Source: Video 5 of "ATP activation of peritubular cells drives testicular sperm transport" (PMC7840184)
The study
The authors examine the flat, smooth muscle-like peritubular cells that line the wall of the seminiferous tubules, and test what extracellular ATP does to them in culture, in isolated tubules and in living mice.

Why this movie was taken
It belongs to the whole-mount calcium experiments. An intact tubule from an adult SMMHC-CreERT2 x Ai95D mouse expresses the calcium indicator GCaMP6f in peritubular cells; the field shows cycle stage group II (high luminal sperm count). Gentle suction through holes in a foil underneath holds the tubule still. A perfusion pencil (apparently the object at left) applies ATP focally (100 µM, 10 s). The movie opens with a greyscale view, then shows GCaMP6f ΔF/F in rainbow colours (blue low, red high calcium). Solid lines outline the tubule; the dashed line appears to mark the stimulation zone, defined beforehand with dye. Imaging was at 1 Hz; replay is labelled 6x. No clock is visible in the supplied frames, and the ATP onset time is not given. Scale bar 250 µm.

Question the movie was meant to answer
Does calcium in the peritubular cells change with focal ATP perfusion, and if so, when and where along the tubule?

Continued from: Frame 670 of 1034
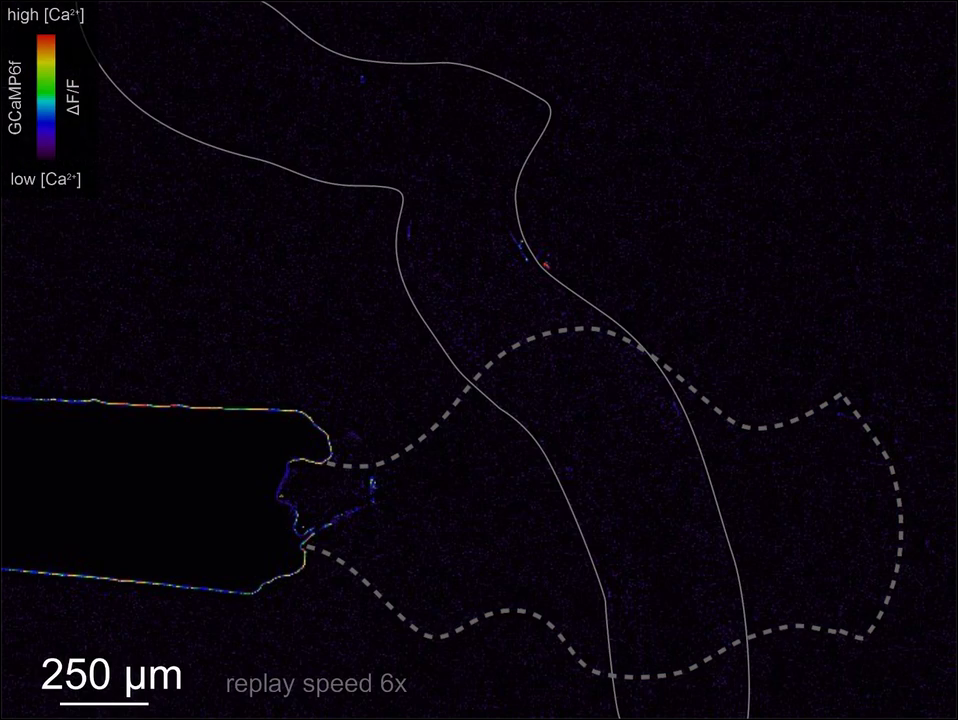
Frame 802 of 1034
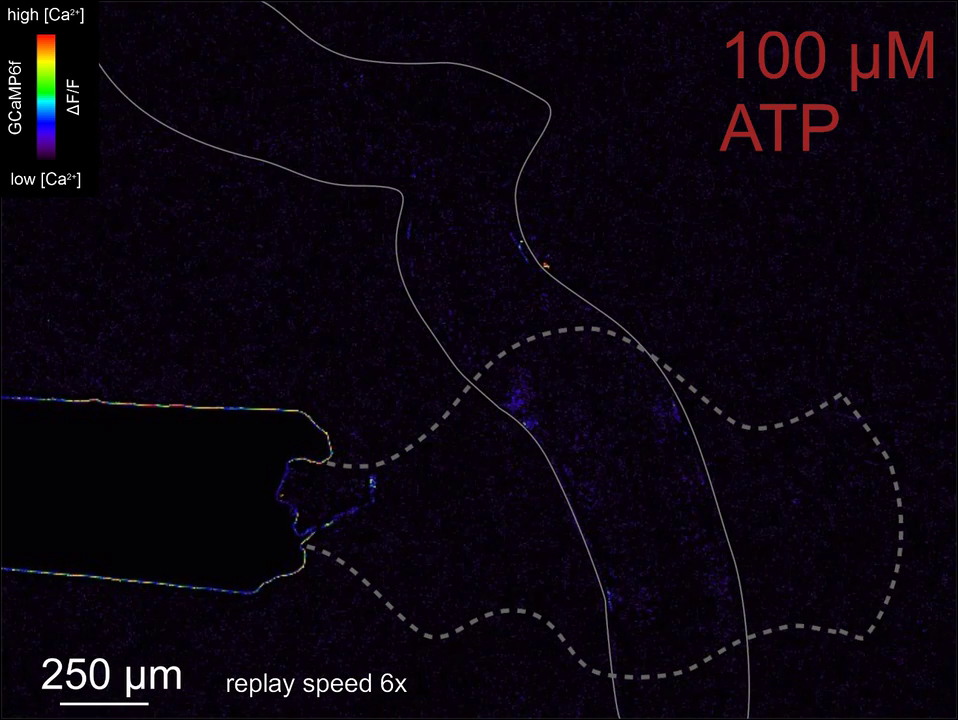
The peritubular cells answer ATP on both flanks at once, and by the end of this interval the strongest part of the answer has passed. Taking each new image as one second, the wall stays quiet for about 8 s of live baseline and for about 4 s more after the ATP label appears. Patches 300 to 400 µm long then light up together along the middle and lower parts of the stimulation zone. One second later calcium peaks: the patches join into stretches of about 500 to 650 µm, more than two-fifths of the tubule inside the zone is active, and a thin strip on the lower pencil-facing flank approaches the top of the scale, though a small shift of the wall could add to that strip.

Such stretches must include many cells. The first surge moves down both flanks by several hundred micrometres in about two seconds, and weaker patches follow near the zone's upper end. Spreading ATP or relay between cells could both do this, but the rise stops at the zone's border and the bend beyond stays quiet, which favours direct activation by ATP. By frame 802 the average rise is below a quarter of its peak, and a patch on the upper pencil-facing flank stands out among fainter ones.

The 4 s lag combines ATP delivery with receptor signalling, so it cannot separate P2X entry from P2Y-driven release. Human peritubular cells in culture express mainly P2X4 (PMC5780482), which makes entry plausible here. A fall this fast while the label is still on suggests receptor desensitisation, emptying stores or calcium pumping, or uneven ATP exposure.

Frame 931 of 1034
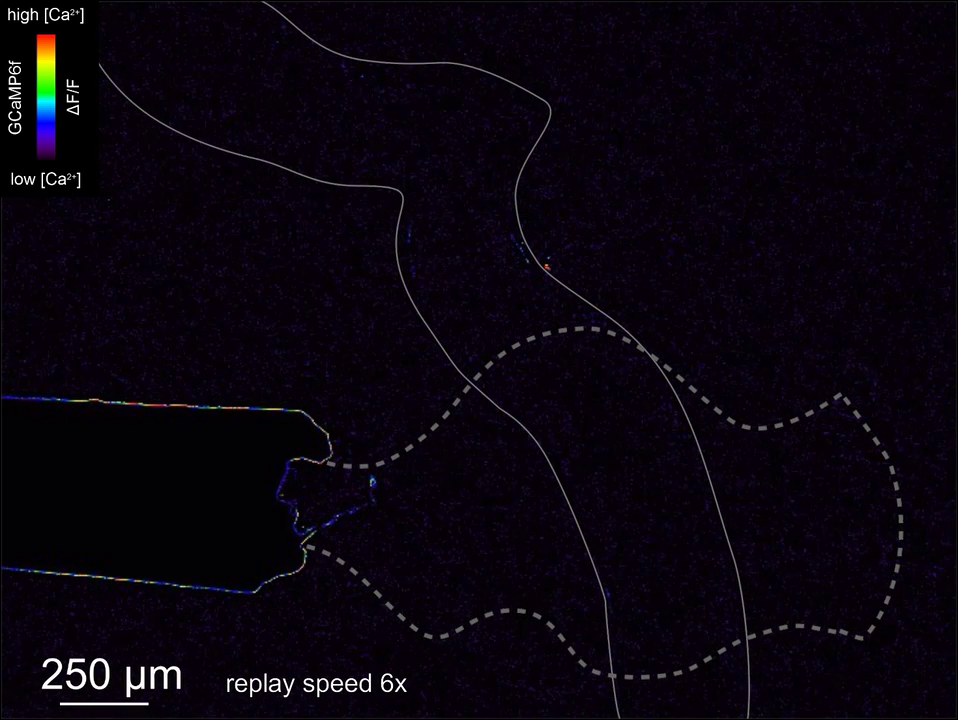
The peritubular cells go on flickering for several seconds after the first surge and then return to baseline. Different patches take turns: after about two seconds calcium rises again along the middle of the far flank over some 400 µm, next at the upper end of the pencil-facing flank, then in the lower part of both flanks, and last in one patch on the far flank. Each flash lasts about one to two seconds, and stretches that fired in the first surge fire again, more weakly. Repeated, asynchronous transients of this kind fit cells that refill and release their stores more or less independently, as smooth muscle cells often do under an agonist; patchy ATP delivery could also produce them. The order jumps between flanks and ends of the zone, so it does not look like one travelling wave.

All activity ends about 6 s after frame 802, still inside the stimulation zone, and the bend above stays quiet. The whole response therefore lasts about 10 s, close to the stated 10 s pulse, whereas the ATP label stays on for about 20 s. The label probably outlasts the pulse, so the final fall may simply follow ATP washing away, with SERCA and plasma-membrane pumps clearing the calcium. P2X entry and P2Y release remain unresolved, and ΔF/F cannot show whether the wall contracted.

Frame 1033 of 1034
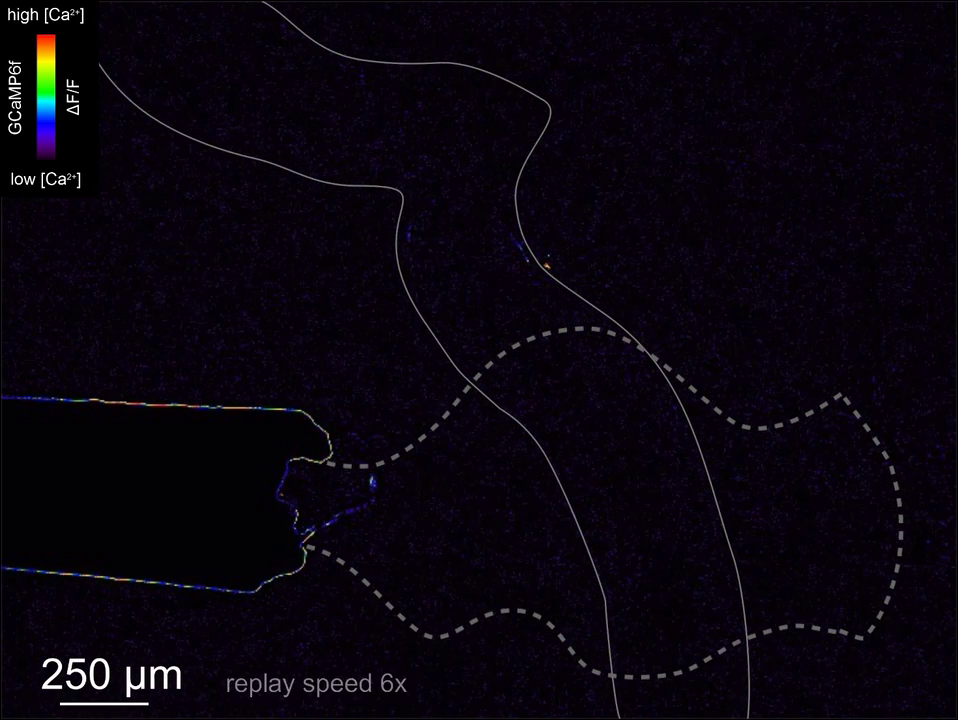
The peritubular cells stay at resting calcium after their response. No patch of wall rises again inside the stimulation zone, and no delayed wave reaches the bend outside it. The speckle keeps changing, so these are live images, probably covering around 20 seconds. The bright points beside the wall above the zone persist throughout, unlike the ATP transient, which fits debris or a fixed edge better than firing cells.

This quiet argues against sustained oscillations or a self-propagating signal: calcium activity seems to end once ATP is cleared, broken down or no longer sensed. SERCA is probably refilling the stores, but only a second pulse could test recovery.

Overall, calcium rose briefly and patchily within the ATP-stimulated stretch, favouring direct local activation. One pulse without a perfusion-only control cannot exclude a mechanical contribution or identify the receptor, and contraction remains untested here.

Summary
Smooth muscle-like peritubular cells wrap the sperm-filled seminiferous tubule. In such cells, ATP can open P2X channels or activate P2Y receptors that release stored calcium; the calcium can then drive myosin contraction, which may help move sperm that cannot yet swim effectively. Human peritubular cells in culture express mainly P2X4 among ATP-gated channels (PMC5780482).

Frames 1 to about 723 are held views for labelling and establish little physiology. Live ΔF/F then shows a quiet wall for about 8 s before the ATP label appears at frame 765 and for about 4 s after it. From frame 785 calcium rises on both flanks of the stimulation zone together, and it peaks at about frame 791, when more than two-fifths of the tubule inside the zone is active. It falls to less than a quarter of that peak by frame 802. Weaker patches then flash in turn on both flanks until about frame 831. The wall is back at baseline by frame 841 and stays quiet to frame 1033. Real times take each new image, every five frames, as one second, which matches 1 Hz imaging and 6x replay at 30 frames per second. Contraction cannot be judged.

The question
Yes. Peritubular calcium rises during labelled ATP perfusion, about 4 s after the label appears, stays active for about 10 s and returns to baseline. It rises on both flanks along most of the stimulated stretch and stops at the zone's borders; the bend above and the short stretch below stay at baseline. Frames 725 to 781 show the quiet before, 785 to 831 the response and 841 to 1033 the quiet afterwards. Frames 1 to 723 cannot serve as a baseline.

Location is clearer than exact latency, because labelled onset may differ from ATP arrival. The label lasts about 20 s, twice the stated pulse. One pulse without a perfusion-only control leaves mechanical stimulation possible, and neither the receptor nor the calcium source is identified.

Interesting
First, the response has two phases: a near-synchronous surge of about three seconds, then weaker, asynchronous flashes in which the same stretches of wall fire again. The pattern is clear, but its cause is not. Store release and refilling in individual cells, differing receptor number and patchy ATP delivery all fit. Faster imaging at single-cell resolution, store depletion and calcium-free bath would separate them.

Second, the first surge moves several hundred micrometres down both flanks in about two seconds yet stops at the zone's edge. Spreading ATP explains the edge more easily than relay, but three images at 1 Hz cannot decide. Reversed flow, gap-junction block and apyrase would test this.

Third, calcium drops steeply within two seconds of its peak, and all activity ends about 6 s before the label goes. The steep drop probably reflects desensitisation, store depletion or calcium pumping, whereas the final end may simply follow washout, since the whole response lasts about as long as the 10 s pulse. Co-perfused dye, a slowly hydrolysed ATP analogue and paired pulses could distinguish these causes.

